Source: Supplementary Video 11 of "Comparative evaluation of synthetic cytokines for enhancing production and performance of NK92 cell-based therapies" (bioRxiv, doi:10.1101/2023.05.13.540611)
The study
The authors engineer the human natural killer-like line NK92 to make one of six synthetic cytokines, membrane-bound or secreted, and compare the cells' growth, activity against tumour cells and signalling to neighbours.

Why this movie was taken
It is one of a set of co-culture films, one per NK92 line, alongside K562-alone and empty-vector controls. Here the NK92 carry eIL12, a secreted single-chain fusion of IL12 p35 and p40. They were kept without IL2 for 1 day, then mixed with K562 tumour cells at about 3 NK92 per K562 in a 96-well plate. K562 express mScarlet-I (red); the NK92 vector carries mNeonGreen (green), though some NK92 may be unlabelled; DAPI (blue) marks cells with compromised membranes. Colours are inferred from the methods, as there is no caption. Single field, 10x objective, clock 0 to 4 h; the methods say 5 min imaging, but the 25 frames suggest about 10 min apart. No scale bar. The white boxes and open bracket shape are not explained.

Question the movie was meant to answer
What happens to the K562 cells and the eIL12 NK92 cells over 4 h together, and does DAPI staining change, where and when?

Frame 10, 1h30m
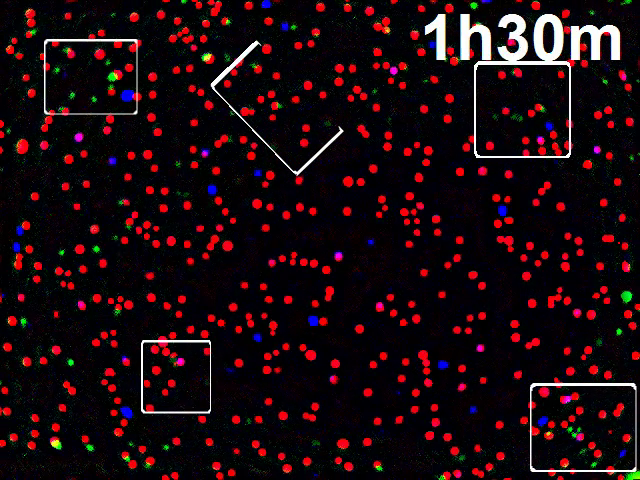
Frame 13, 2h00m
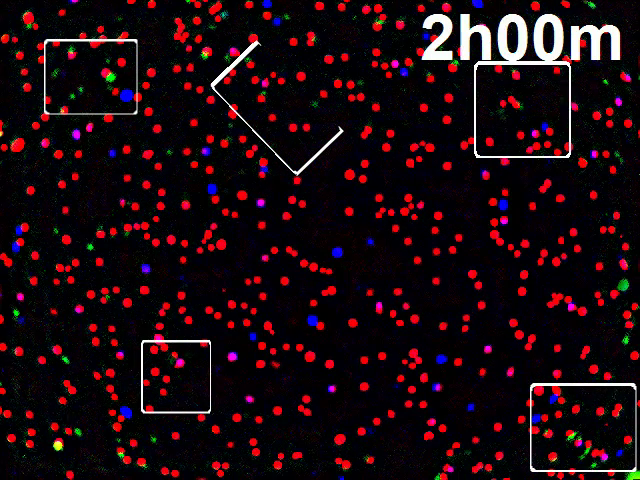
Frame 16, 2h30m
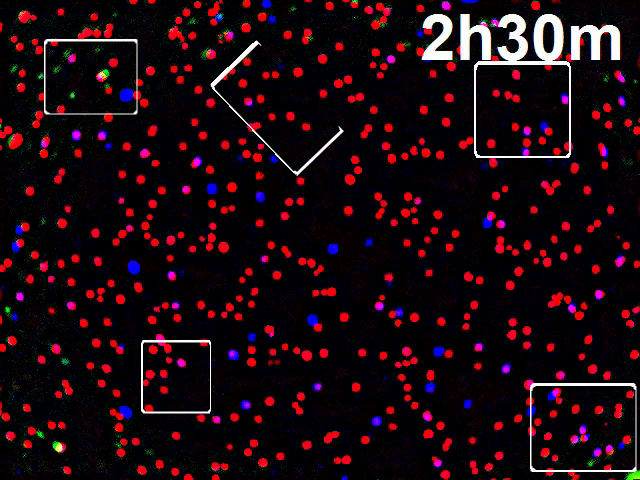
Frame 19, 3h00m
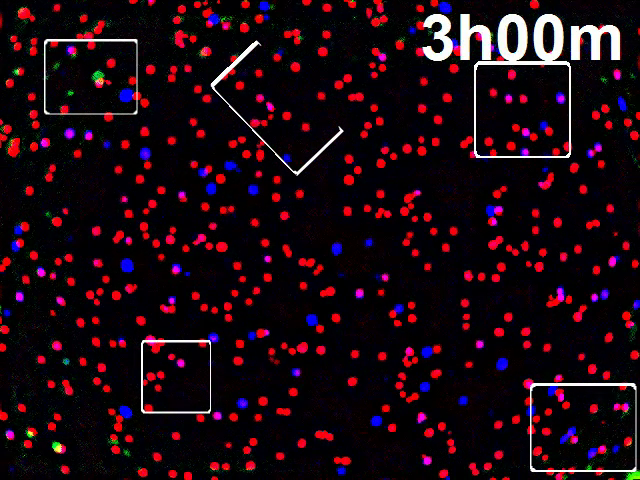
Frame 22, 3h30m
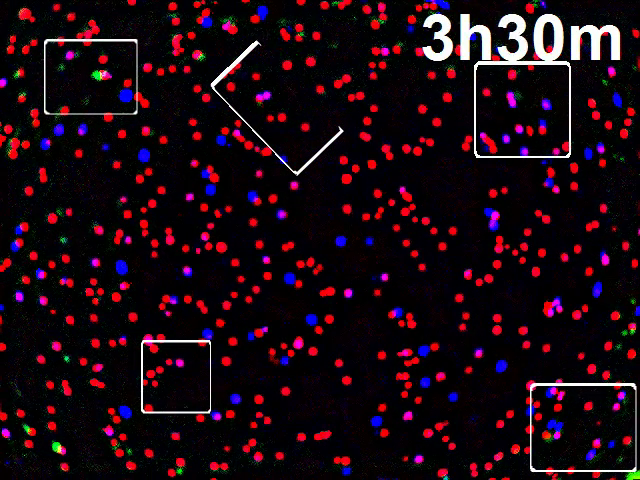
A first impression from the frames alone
Neighbouring permeable K562 hold mScarlet for a long time, then empty within the same short window. Seen: K562 in this row become mScarlet/DAPI double-positive at different times, the earliest from about 1h10m-1h20m and another from about 2h10m. Both still hold mScarlet around 3h00m-3h10m, then become nearly DAPI-only by about 3h40m-3h50m. A third neighbour also loses most mScarlet in the last hour, and at least one DAPI area enlarges. A single stable lesion would be expected to leak steadily from first dye entry, so the plateau followed by a drop suggests a second event, such as secondary necrosis, failed repair or a new hit by an unseen NK92. The shared timing despite different uptake times hints at a local trigger. That is inference from three cells, and chance is possible.

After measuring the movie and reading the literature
Some attacked tumour cells leak first, empty later
A minority of leukaemia cells attacked by NK92 cells let in a small DNA dye, keep their red protein for about 1 to 2 hours, then lose it quickly; no sign was found that neighbours empty in step, though that test was weak.

Two limits first. The shared-timing claim came out against the reader, with a weak test. The second-hit claim was not tested, because NK92 label is faint in this film.

When a lymphocyte damages a target, small molecules can cross the membrane before proteins escape. The reader saw a row of K562 that took up DAPI at different times, held mScarlet, then emptied together.

The timings hold for two cells. A fills at 1h30, keeps a flat red area to 2h50 and is DAPI-only by 3h40; B fills at 2h20-2h30 and is DAPI-only by 3h50. C overlaps a red neighbour and never fully empties. D, close by, fills and half-empties within about 30 minutes. A clean plateau in this row therefore rests on A.

Across the field, 20 of 84 new double-positives emptied, 7 of them 50 minutes or more after bright DAPI. Over five co-cultures the long-delay count is 28 of 69 emptyings. Of 22 long-delay traces printed, I read 7 as clean plateau-then-drop; the rest slope, fluctuate or are broken tracks. The same detector finds 0 onsets in K562 alone. Two clean cells were checked by eye: one in Video 10 empties in a single frame after 10 frames, with an NK92 attached from before dye entry, and one in Video 12 empties with DAPI enlargement after 13.

Red is nearly saturated in live cells, which can hide slow leakage. For A, a clipped exponential leak from dye entry fits worse than one starting eight frames later. The delayed model has an extra parameter, and other cells were not fitted. DAPI enlargement at emptying holds in Video 11 but not in Videos 10 or 14.

Neighbours within 60 px empty no closer together than shuffled cells in Videos 11, 10 and 12 (7, 27 and 7 pairs). This rules out strong field-wide coordination, not a trigger confined to one row. Over half of random late-emptying triples fall within three frames, so the row does not need one.

The best reading is that a minority of attacked K562 pass through a dye-permeable, protein-retaining stage and then rupture on their own schedule. What ends the stage is inference. Separate dye and protein permeability is known from secondary necrosis, and heterogeneous leakage of NK targets from calcein films. What is left is the delay measured here. The paper's text and Figs 3 and 5 report killing totals only. Unclipped 5-minute data with fully labelled NK92 would decide between one lesion and a second hit.

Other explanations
(1) Local shared trigger: ~0.05. No synchrony in 3 of 3 movies tested (Videos 11, 10, 12; 7, 27 and 7 pairs <60 px; p=0.51, 0.68, 0.55). The test is weak: the planted pattern it found was strong and smooth, so a trigger confined to this one row is not excluded. 55% of random triples of late emptiers fall within 3 frames (13% of all triples), so the row is unremarkable.
(2) Second hit by an NK92: ~0.2. The needed test, NK contact at emptying against matched non-emptying cells, was not run; green is faint in Video 11 and some NK92 may be unlabelled. In the one clean Video 10 cell viewed, an NK92 is attached before dye entry and still beside it at emptying, which fits both this and a slow single lesion.
(3) Smooth leak hidden by saturation: ~0.15 as the main account. Disfavoured in A only; may suit B, D and the sloping traces.
(4) Overlap or mistracking: contributes to B's early spot, C's drop size and several long-delay tracks. Does not explain A or the two cells viewed in Videos 10 and 12.
(5) Bleaching, focus, display drift: rejected; total red is flat from frame 3 on and neighbours stay bright.

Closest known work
Nearest: PMC2980494 (opened, passages). NK killing in microwells, n=117 events, ~30% abrupt complete calcein loss with swelling and bursting, the rest a partial drop then slow leakage. Same: single-cell heterogeneity in leakage from NK targets. Differs: calcein, 293T, no DNA dye, so no dye-entry-to-protein-loss delay.
PMC10657445 (opened, passages): in secondary necrosis NINJ1 deficiency reduces LDH release but not Sytox Green entry, so the two permeabilities are separable; no NK cells, bulk assays.
PMC8410835 (opened, passages): sublethal CTL hits add up with decay below 50 min; relevant to rival 2.
PMC6092488 (opened, passages): NK-target protease reporters; nothing on this delay in the passages read.
PMC10987646 (search opening only): NINJ1 and rupture in ferroptosis.
Left as new: only the per-cell delay (5-13 frames, 50-130 min in the long-delay minority) between DAPI entry and mScarlet loss in NK92-K562 films. Search was limited to openly licensed PMC.

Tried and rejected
Neighbour synchrony of emptying, entry and residual times at 40-120 px in Video 11: none; emptying in Videos 10 and 12: none. Neither has much power.
Entry-emptying correlation (r=0.79 Video 11, 0.74 Video 10) is partly built in, since emptying must follow entry, so it is not used as evidence. Emptying times are more spread than entry in Video 11 (SD 4.6 vs 3.9) but less in Video 10 (4.5 vs 5.2).
DAPI enlargement as a general signature: rejected.
Lower DAPI threshold: gave 247 apparent onsets in hazy Video 8, so the higher threshold was used.
Not run: leak model on cells other than A; NK contact at emptying; trace-shape check in Videos 14 and 8; a formal automatic plateau classifier. The clean-trace counts are my reading of printed traces.

